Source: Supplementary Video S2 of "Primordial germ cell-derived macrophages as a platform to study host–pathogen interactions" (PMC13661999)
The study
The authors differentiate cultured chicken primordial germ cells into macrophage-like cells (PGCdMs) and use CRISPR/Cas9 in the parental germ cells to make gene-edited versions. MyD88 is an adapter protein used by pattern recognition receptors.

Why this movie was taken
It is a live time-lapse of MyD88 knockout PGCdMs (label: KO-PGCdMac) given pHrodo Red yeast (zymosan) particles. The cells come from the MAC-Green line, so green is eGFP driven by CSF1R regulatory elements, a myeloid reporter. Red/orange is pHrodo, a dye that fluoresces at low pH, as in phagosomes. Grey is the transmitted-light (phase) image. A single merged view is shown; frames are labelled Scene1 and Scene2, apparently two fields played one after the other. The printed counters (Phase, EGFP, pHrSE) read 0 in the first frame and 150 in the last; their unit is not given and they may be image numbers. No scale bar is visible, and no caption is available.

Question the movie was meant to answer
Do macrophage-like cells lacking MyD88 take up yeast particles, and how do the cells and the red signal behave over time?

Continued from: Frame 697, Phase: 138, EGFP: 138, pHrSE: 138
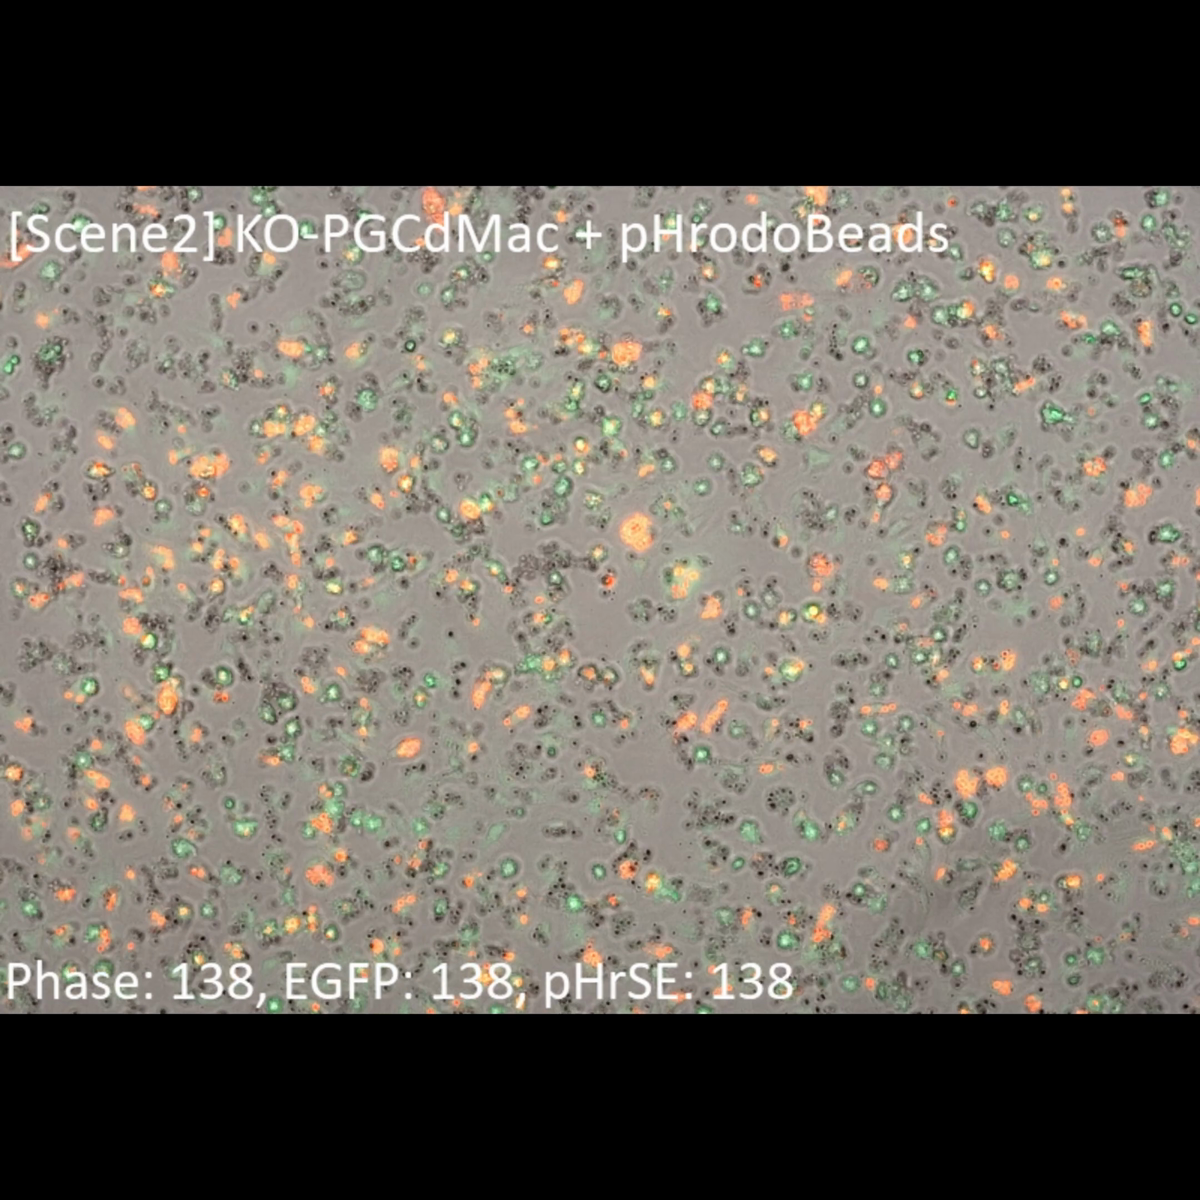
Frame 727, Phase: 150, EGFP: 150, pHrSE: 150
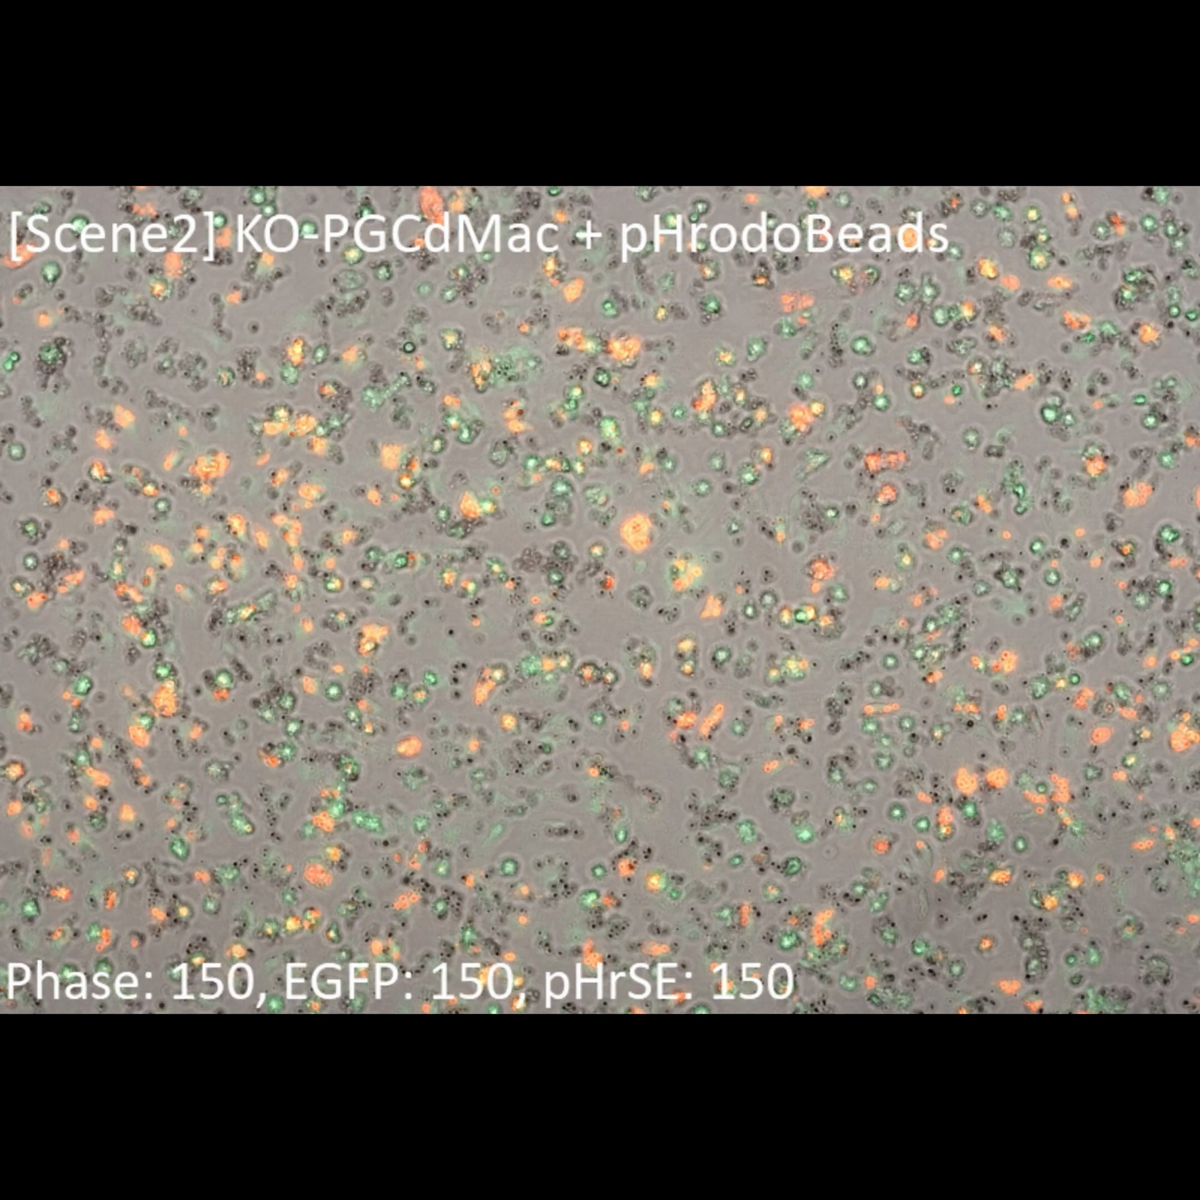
The MyD88-knockout cells in this second field also finish at a plateau: they hold acidified cargo while still moving and changing shape. Nearly all established pHrodo sites persist, including the large rounded central mass, and I see no clear new wave of loading. One elongated loaded cell contracts into a compact body by about count 140, while a loaded cell in another group lengthens and reorients. A granular eGFP-positive cell stretches out without gaining pHrodo, so motility and cargo load are not tightly linked.

The large clump of dark spheres first becomes more compact, then opens into smaller groups by 150. As in the first field, gathering is reversible, probably through weak attachment and jostling by cells.

Agreement between the two fields supports sustained uptake and acidification without MyD88, probably through engulfment receptors that signal independently of it. Any effect on rate, capacity or cytokine output still needs a wild-type comparison and separate assays.

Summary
The chicken macrophage-like cells engulf zymosan and acidify the resulting phagosomes without MyD88; pHrodo brightens as pH falls. At count 0 in both fields, adherent, mostly elongated cells carry CSF1R-eGFP and almost no acidified cargo, apart from one angular object that is probably debris. Dark zymosan spheres settle over the cells between about counts 3 and 8. The first new pHrodo sites appear by about 8 to 10, and dozens are present by 23. Loading is strongest to about 60: new cells join while early ones fill with grains and level off by about 45, as expected when several phagosomes acidify in one cell. Recruitment slows by about 100 and nears a plateau by 140 to 150. About nine in ten sites lit at 60 still have signal at 150, and loaded cells still stretch, contract and reorient, so the cytoskeleton stays active. From about 90 to 110, rounded eGFP-bright cells multiply. Most zymosan spheres never light up.

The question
Yes: MyD88-knockout cells take up particles and acidify them, and the signal rises, then largely persists. The movie answers this clearly for the population, in both fields: compare count 0 with 23, 58 to 63 and 103 to 150. The cell-associated granular signal, some of it in eGFP-positive cells, supports phagocytosis, although this magnification cannot prove that each grain is internal, and no uptake or acidification inhibitor is shown. The companion wild-type movie follows a similar course, reaching half its final pHrodo area at about count 52 to 54 against 60 to 62 here, with a larger final area (about 10 to 11% of the field against 4 to 7%). A modest defect is therefore possible, and mouse macrophages lacking MyD88 do take up some bacteria poorly (PMC8127205). But the wild-type cells look different from the start, show no eGFP, already have particles near them at count 0, and may be displayed differently, so rate and capacity remain open, as does cytokine output. The knockout itself rests on the label. The counter advances about 2.5 per image, so it is probably elapsed minutes rather than an image number.

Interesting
First, rounded eGFP-bright cells become common late in both fields, cell by cell, which makes a shared focus shift unlikely. Knockout cells given LPS alone also round and brighten, earlier and more completely, so cargo is not required. They could reflect stress, detachment or MyD88-independent signalling. I am confident of the change but unsure of its cause. Untreated, imaged controls, a viability dye, z-stacks and CSF1R mRNA would test this.

Second, cells differ in appetite: some fill heavily while neighbours among zymosan spheres stay pHrodo-negative. This could reflect maturation state or receptor level, or binding without acidification. I am fairly confident of the difference, less so of its origin. Sorting by pHrodo for RNA sequencing, plus an always-on particle label, would separate these.

Third, zymosan spheres gather into clumps, some of which later loosen, leaving barer ground. In the first field a loaded cell contracts at about 130 to 138 and ends inside a rosette of spheres, so cells probably bind more particles than they engulf and drag them along. The movement is clear; the attachment is inferred. Cell-free wells, labelled particles and an actin inhibitor would test whether cells drive it.

